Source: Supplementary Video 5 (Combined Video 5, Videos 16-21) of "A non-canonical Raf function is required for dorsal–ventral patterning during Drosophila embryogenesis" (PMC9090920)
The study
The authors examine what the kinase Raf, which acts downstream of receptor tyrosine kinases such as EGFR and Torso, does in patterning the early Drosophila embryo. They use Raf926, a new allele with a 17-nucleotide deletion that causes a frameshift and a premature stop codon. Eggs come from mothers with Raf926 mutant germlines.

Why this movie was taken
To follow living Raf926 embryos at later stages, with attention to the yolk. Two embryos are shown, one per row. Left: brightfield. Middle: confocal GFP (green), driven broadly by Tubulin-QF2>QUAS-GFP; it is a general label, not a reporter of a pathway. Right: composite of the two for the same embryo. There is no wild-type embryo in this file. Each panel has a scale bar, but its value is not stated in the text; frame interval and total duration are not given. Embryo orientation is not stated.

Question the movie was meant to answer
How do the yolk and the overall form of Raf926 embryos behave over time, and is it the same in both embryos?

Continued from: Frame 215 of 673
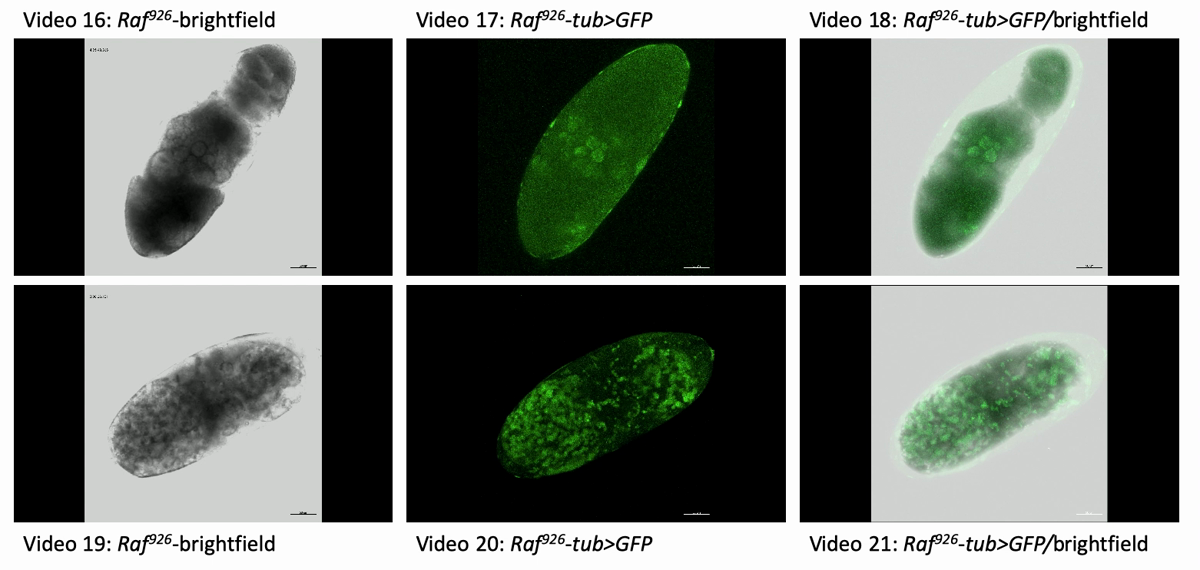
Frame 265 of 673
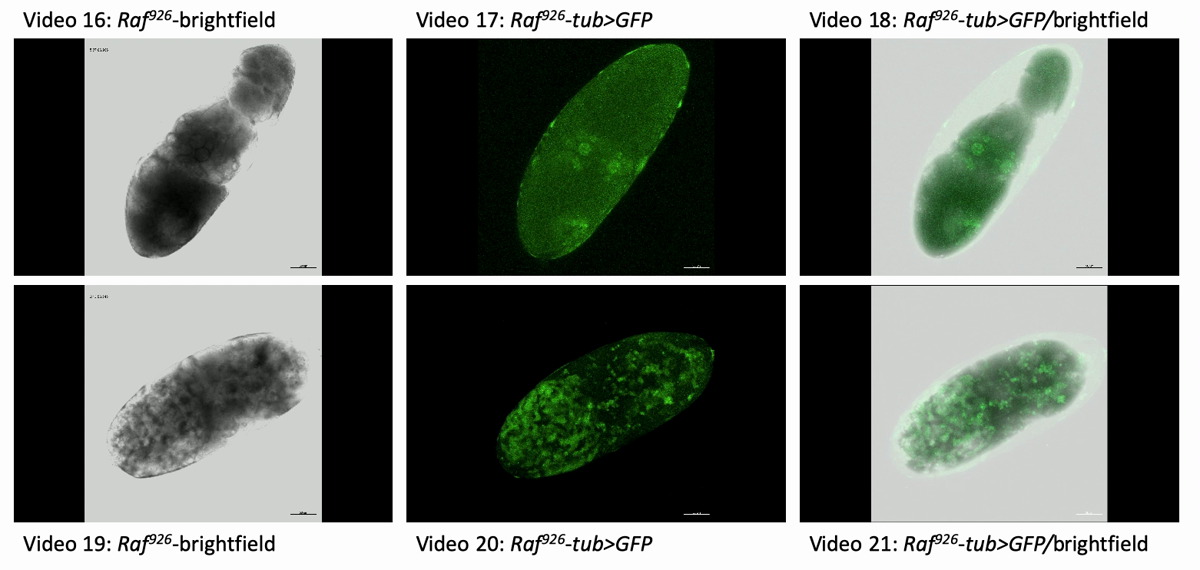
The upper embryo keeps its three-part form while its middle compartment shrinks. The neck beside the pale end lobe becomes thinner and clearer, and the old waist keeps its sharp cleft on one flank. Slow constriction is probably squeezing the middle compartment, although tissue loss or breakdown could also shrink it.

The round bodies move within that compartment. Their tight GFP cluster loosens, leaving one near the centre and others toward a flank, several with a brighter rim than core. This fits labelled cytoplasm around unlabelled yolk or a vacuole, either in swollen cells or in yolk masses. Because they separate, I see less support for merging; some may simply leave focus.

The lower embryo's retracted pole briefly rounds up behind a smooth, pale margin, then becomes ragged again as dense material clumps nearby. Local contraction or fluid movement may explain this reversal. GFP patches thin toward that pole but stay crowded and elongated at the other, so yolk coarsening is uneven. No new deep fold forms.

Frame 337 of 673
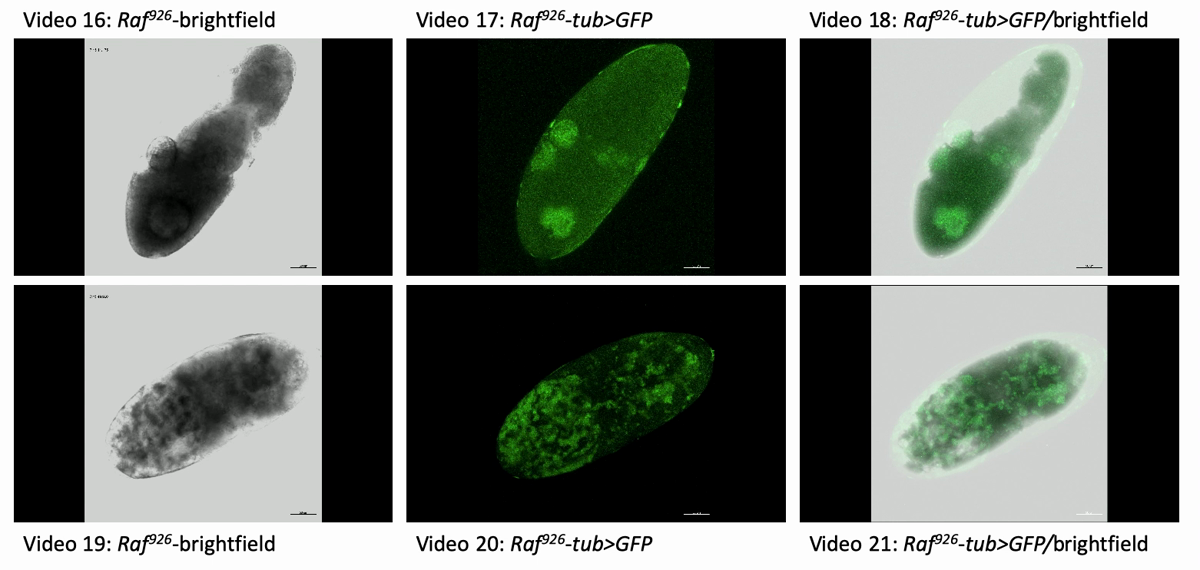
The upper embryo is losing containment at its old waist, where a round, thin-walled body now bulges past one flank. GFP shows this body before brightfield does, in line with the other panels running ahead. A hernia of yolk or cytoplasm pushed through a weak body wall is likely, but a rounded cell mass or bleb would look similar, and I can't see a break. At the same place the sharp cleft on the opposite flank fades, and the end and middle yolk masses become almost continuous, so the three-part form I described is being lost.

A second round body gradually sharpens inside the dense end mass while its GFP grows from a weak patch into a large, granular one. Labelled material fills both bodies, which weakens my idea of a labelled rim around an empty core. Swelling, coalescence or movement into focus could explain this.

The lower embryo keeps its outline. Its yolk opens larger clear spaces at one end, where GFP forms a coarser mesh, while the retracted half stays denser, so degeneration or coalescence remains uneven.

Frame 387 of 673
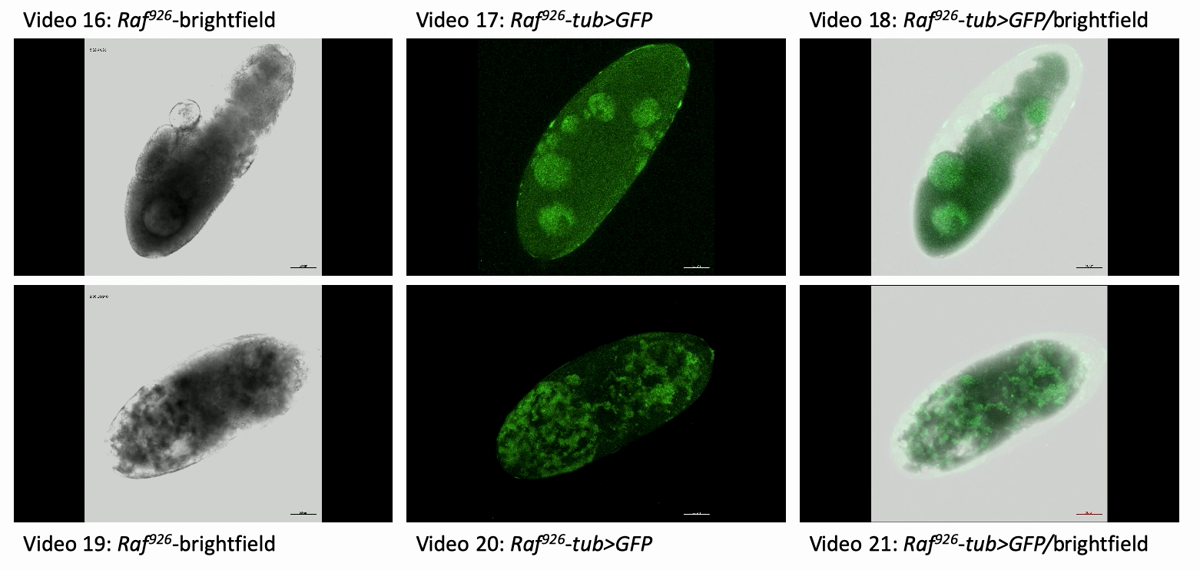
The upper embryo is losing more of its contents through the flank at the old waist. The thin-walled body that bulged there moves steadily outward, clears of dark material and ends as a nearly transparent sphere around a small granular clump, apparently still tethered to the body. Its size barely changes, so clearing probably reflects separation from the yolk, or contents settling or draining, more than swelling. A membrane-bound hernia or bleb now fits better than a compact cell mass, though no break is visible.

A second, larger bulge then appears quite abruptly beside it, filling the notch next to the dense end mass. A large GFP-labelled body there suggests more cytoplasm or yolk being pushed through the same weak region. Other round GFP bodies appear toward the pale lobe, by movement or a change of focus. The neck beside that lobe fills out, so it too was reversible; falling internal pressure or tissue relaxation could explain this.

The lower embryo keeps its outline and its uneven coarse yolk; its GFP mesh shifts only slightly, and nothing herniates.

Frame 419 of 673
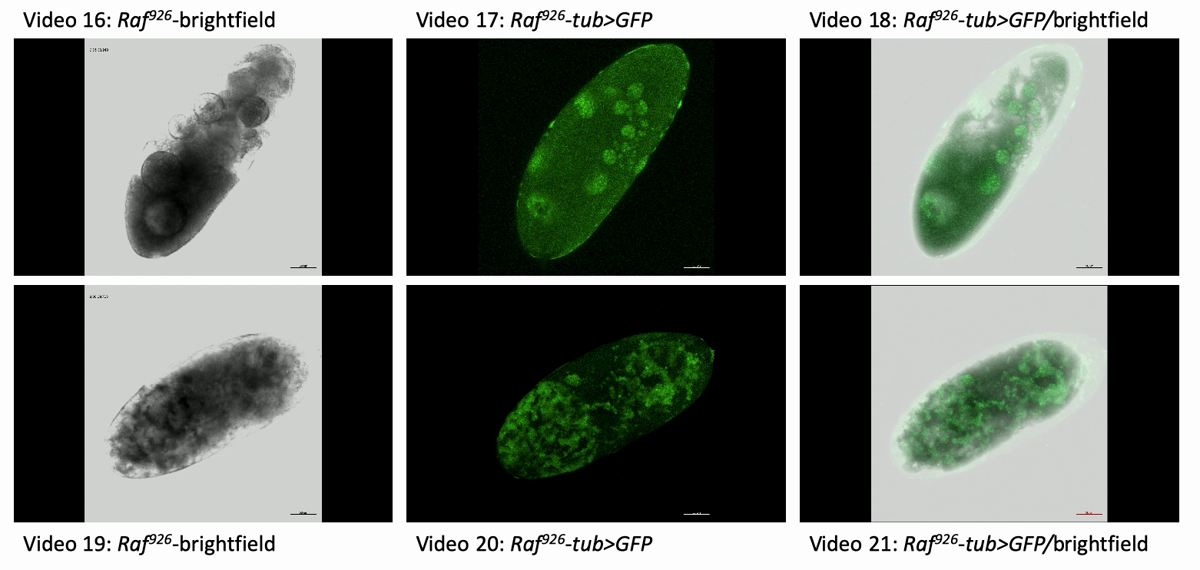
The upper embryo's middle is breaking up into separate round bodies, so its loss of containment is no longer a single hernia. Bodies first multiply along the original flank, then a granular one emerges on the opposite flank and ends nearer the pale lobe. The dense end mass now stops at sharp shoulders on both sides, like an open cup, with ragged material between the spheres. The body wall has probably failed around much of the old waist, so I was wrong to place the losses at one weak region. The smooth, thin outlines suggest membrane-bound yolk or cytoplasm. The largest, near 80 µm (taking the scale bar as 50 µm), are far bigger than a normal epithelial cell, though cell clusters remain possible.

GFP changes from a few large bodies to many smaller ones along one flank, while the large ones near the dense end fade. Fragmentation would fit, but I see no splitting, and focus could contribute.

The lower embryo holds its outline. In the last new picture, its clear spaces partly fill and coarse clumping extends through the denser half, making its yolk more uniform. The upper embryo's composite also changes shape abruptly in that picture, so a shared jolt or refocus may contribute to both. Coarsening and disintegration still look like separable outcomes here.

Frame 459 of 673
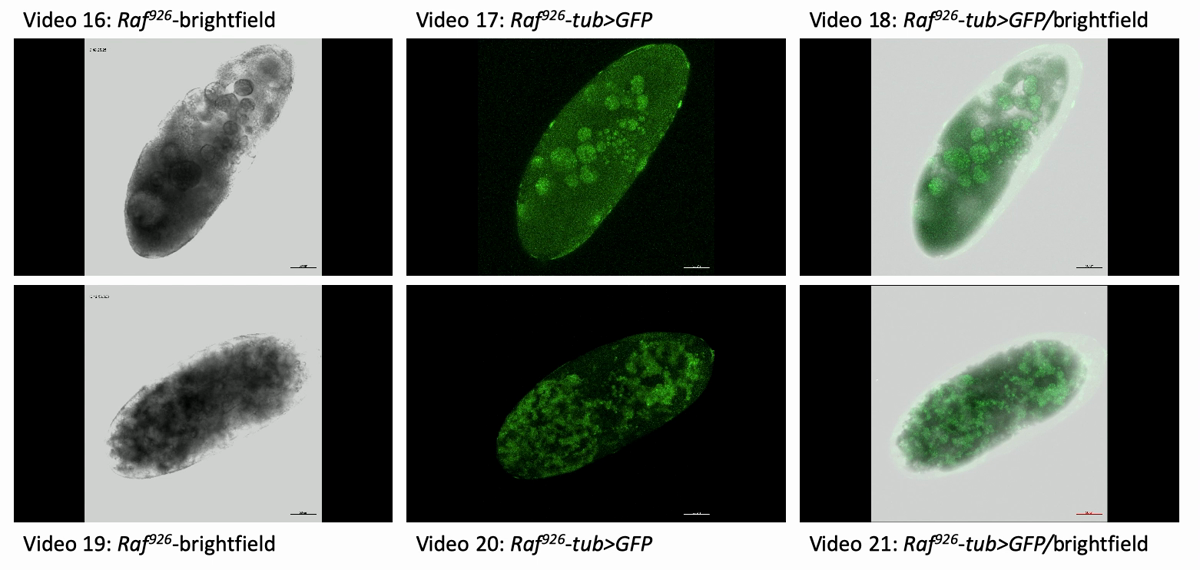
The upper embryo's dense end mass has lost its cup shape, and its yolk has spread back into the broken middle. At first only the fragments change: small round bodies multiply along the flank opposite the first hernia, while the cup and its large bulge hold. Then, within one picture, the shoulders vanish, the flanks become smoother and fuller, and a dark round body appears inside the yolk. Relaxation or collapse of a constricted rim would release yolk this way. By the panel clocks, though, this falls at about the same recorded time, between nine and ten hours, as the lower embryo's abrupt yolk change, so a jolt, roll or refocus shared by both could contribute. I inferred too firmly that the wall had failed around the waist; displaced material may partly have been held outside by constriction.

GFP shows one large mid-body mass giving way to a cluster of separate large bodies, beside many tiny ones on one flank. That strengthens the case for fragmentation, but movement into focus remains possible.

The lower embryo keeps its outline. Its yolk clumps and GFP patches become slightly finer and more even, so its coarsening isn't one-way.

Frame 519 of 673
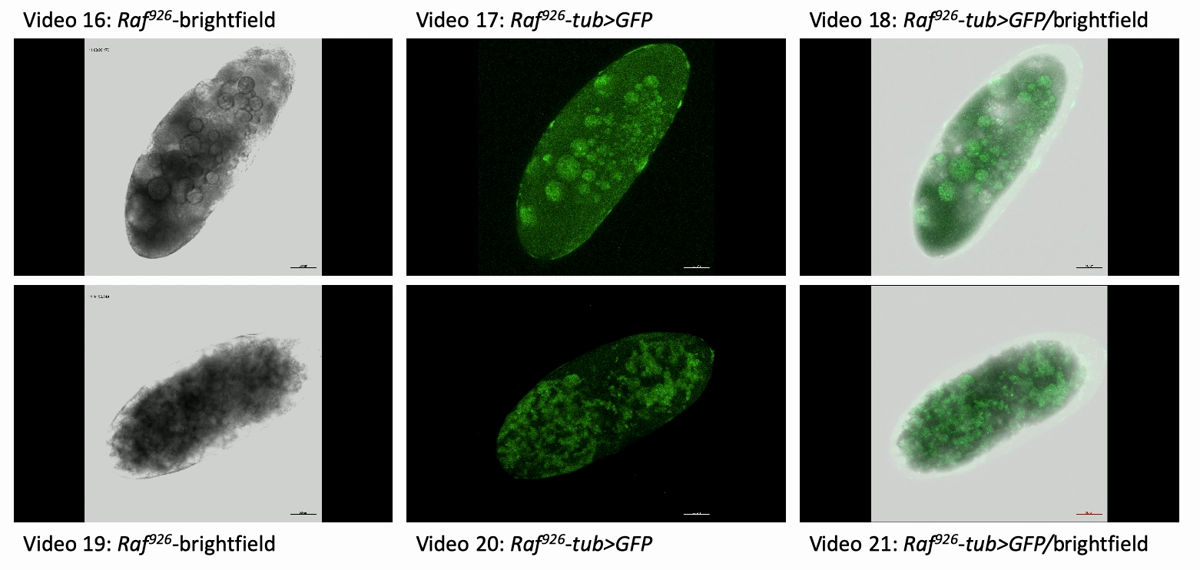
The upper embryo's interior is turning into a loose collection of round bodies, and its dense yolk is breaking up with it. A few outlines first appear around the dark sphere inside the end mass. More then become visible quite abruptly, pale spaces open beside that end's flank, and the bodies extend in a chain toward the pale lobe. Yolk may be dispersing between membrane-bound masses or swollen, dissociated cells; thinning yolk could also simply unmask bodies already there. GFP supports real structures: the mid-body cluster spreads out, while small bodies become widespread and some look larger. I see neither division nor fusion. Because bodies also occur deep inside the yolk, I overemphasised herniation as their source. The outer body stays broad, so this disorganisation doesn't need a tight constriction.

The lower embryo instead becomes finer and more evenly opaque, filling some clear spaces. Its GFP patches hardly rearrange, and no large spheres form, so the two embryos' interiors are still diverging.

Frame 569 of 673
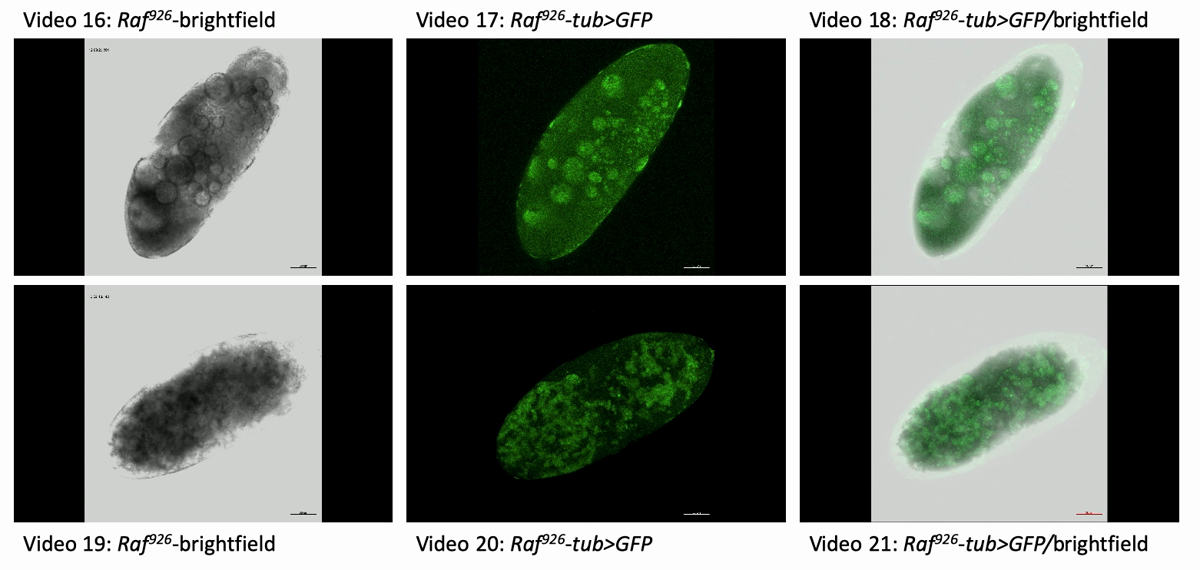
The upper embryo is swelling internally and beginning to constrict again at its old waist. Beside the dense end mass, one pale space I described as an opening in the yolk enlarges and gains a round outline with dark granules inside, so it looks more like a body displacing yolk than a simple gap. Another large sphere becomes clear fairly abruptly at the flank near the pale lobe, where a GFP body also looks larger and rounder. Fluid uptake or coalescence could enlarge them, but movement into focus is possible.

Many neighbouring spheres, including the dark one, keep their relative positions and outlines, which favours discrete, probably membrane-bound masses over mixing yolk currents. The flank notch then deepens slowly, more strongly in the composite, and the neck beside the pale lobe narrows again. Despite its disordered interior, the body wall can probably still contract, although passive collapse remains possible.

The lower embryo hardly changes: its clumped yolk and GFP patches persist without spheres or new folds.

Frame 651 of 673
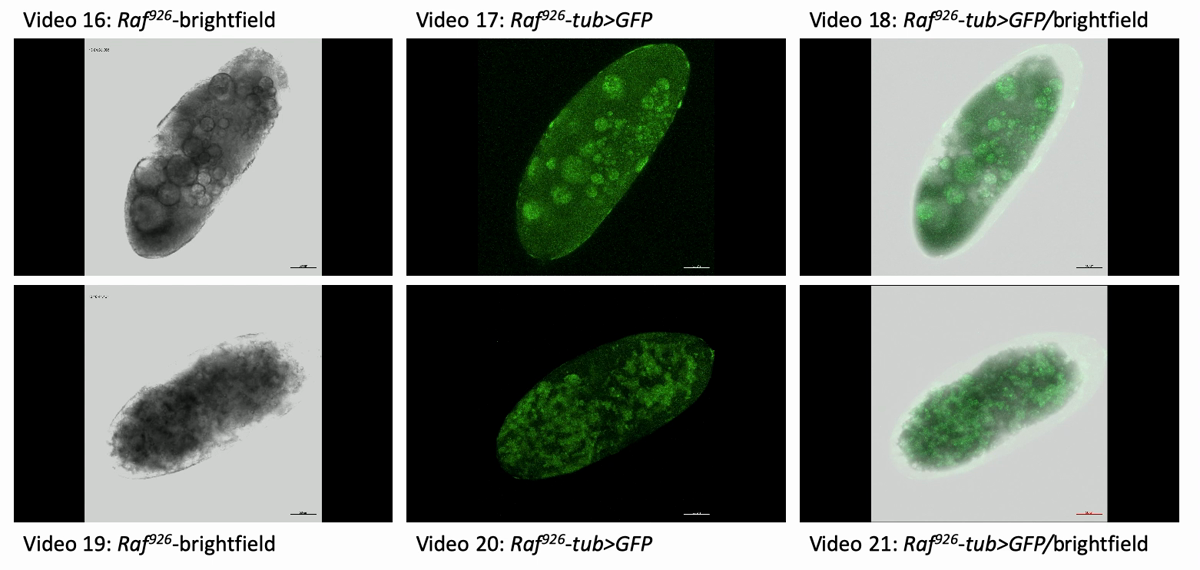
The upper embryo is left packed with round bodies as its recording ends, near 13 hours on the panel clock. Over its last few brightfield pictures, about an hour, the notch at the old waist persists without clearly progressing. Nearby, the large pale body still displaces dense yolk, while a cluster of smaller, clearer spheres becomes distinct toward the opposite flank. Toward the pale lobe, a light granular patch fades as one large sphere gains a sharper rim and visible inclusions. Yolk and cytoplasm are probably still sorting locally into membrane-bound masses, though small shifts in depth could reveal existing ones. The GFP-labelled bodies mostly keep their arrangement, and I see no fusion or division.

The lower embryo keeps its clumped yolk, with only slight regrouping of its GFP patches and no large spheres. Every panel then holds its last picture, so the stillness at the end is the end of the recording and says nothing about settling, arrest or death. Neither embryo shows an enclosed gut or regular segments: yolk disorganisation is shared, but its form differs. Without a wild type, the movie alone can't assign it to Raf loss.

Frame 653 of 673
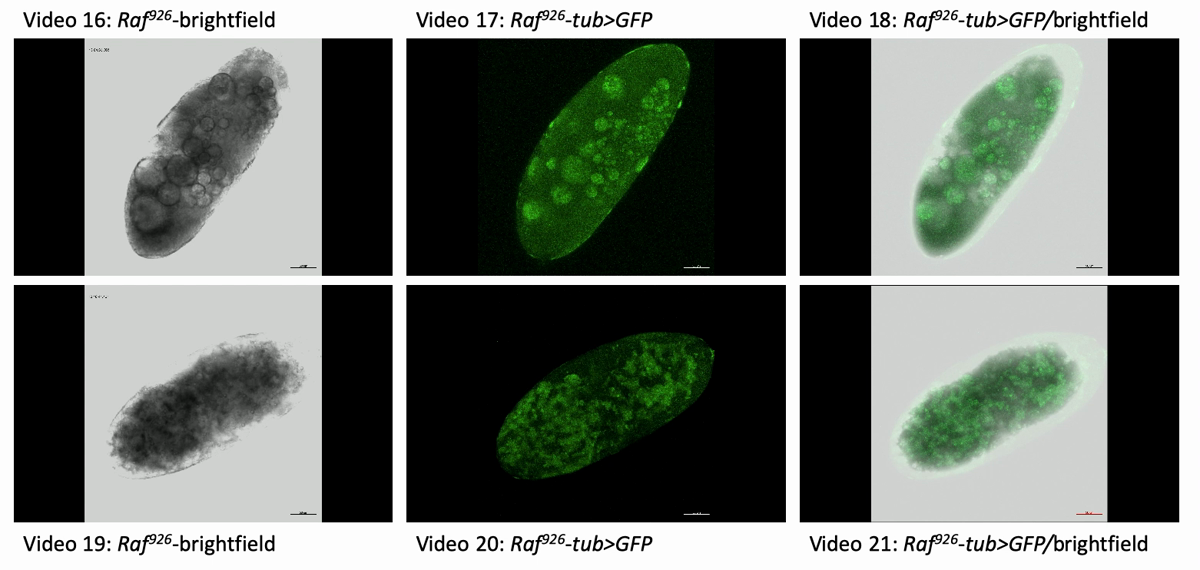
Nothing new is recorded in this very short interval: every panel is still holding its final picture, so it cannot test whether contraction, yolk flow, sorting or swelling continues. The stillness is no evidence for a stable state, death or developmental arrest.

The held pictures do give the end state. In the upper embryo, packed round bodies occupy much of the interior, the large pale body displaces dense yolk, and the notch at the old waist is still present. The lower embryo has clumped yolk, patchy GFP and a gap at its retracted pole. The contrast therefore remains: large discrete bodies in one, coarse yolk without large spheres in the other.

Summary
A fly embryo normally wraps its yolk in a gut grown largely from terminal regions that maternal Raf helps specify. Both Raf926 embryos began with one opaque, undivided yolk mass (frame 1). The panel clock runs to about 13 hours, in pictures about 13 minutes apart. The body walls folded and pushed yolk about. The lower embryo cleaved its yolk into two or three lobes, remerged them and parted them again (frames 69-105, roughly the second and third hours), probably by contraction and relaxation. The upper embryo formed flank lobes (frame 91), then a deep waist that later eased while a second neck tightened, giving three compartments (frames 135-215).

Their interiors then diverged. In the upper embryo, round GFP-labelled bodies, some reaching 50-80 µm if the scale bar is 50 µm, appeared mid-body; some bulged out at the old waist (frames 337-419), and many finally packed the interior. These are probably membrane-bound yolk or cytoplasm, swollen cells or cell clusters. The lower embryo's yolk coarsened into clumps within a fairly constant outline, and its GFP puncta became irregular patches. Neither embryo showed an enclosed gut or regular segments.

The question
The movie answers this partly. It clearly shows that yolk is unstable in both embryos: each starts with a single mass, moves it between transient compartments and ends with it disorganised (frames 1, 91, 607). It shows equally clearly that the form differs. The upper body constricts deeply, extrudes material and fills with large spheres (frames 215, 419, 607); the lower constricts early, then keeps its outline around clumped yolk without large spheres.

With two embryos and no wild type, this file cannot say which features come from Raf loss, or whether stage, health or orientation explains the difference. Companion movies add that another Raf926 embryo makes no ventral furrow but folds transversely and relaxes within about ten minutes, and that Raf926 embryos lack patterned twist-GFP, so missing mesoderm may matter as well as missing terminal regions. The upper brightfield and lower GFP-only panels run about three pictures late, some abrupt changes may include refocusing or a jolt, and every panel is frozen after frame 607, so final stillness is not arrest.

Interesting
1. Large round GFP-labelled bodies form in the upper embryo (frames 215-607). They may be yolk masses enclosed by cytoplasm, swollen cells or clusters of dissociated cells; a companion Raf926 embryo with the same label sheds loose rounded cell-like bodies and gains a labelled mass of about 80 µm. I am confident they are real, because brightfield also shows round bodies, but unsure of their identity. Membrane and nuclear markers with z-stacks would test this.

2. The lower embryo's yolk divides and remerges (frames 69-105). Contraction of the body wall or yolk cell could drive this without a formed gut. I am moderately sure the yolk moves, less sure of the cause; pictures about 13 minutes apart could hide whole folding cycles, and rolling could exaggerate them. Faster imaging of myosin, with acute contractility inhibition, would test this.

3. The lower embryo's separate puncta become a coarse mesh (frames 91-419). Labelled yolk nuclei and their cytoplasm, or cells, may be aggregating, or the yolk degenerating. I am fairly sure of the change but not its cause. Tracking nuclei with a histone marker beside a death marker, in mutant and wild-type embryos, would test this.

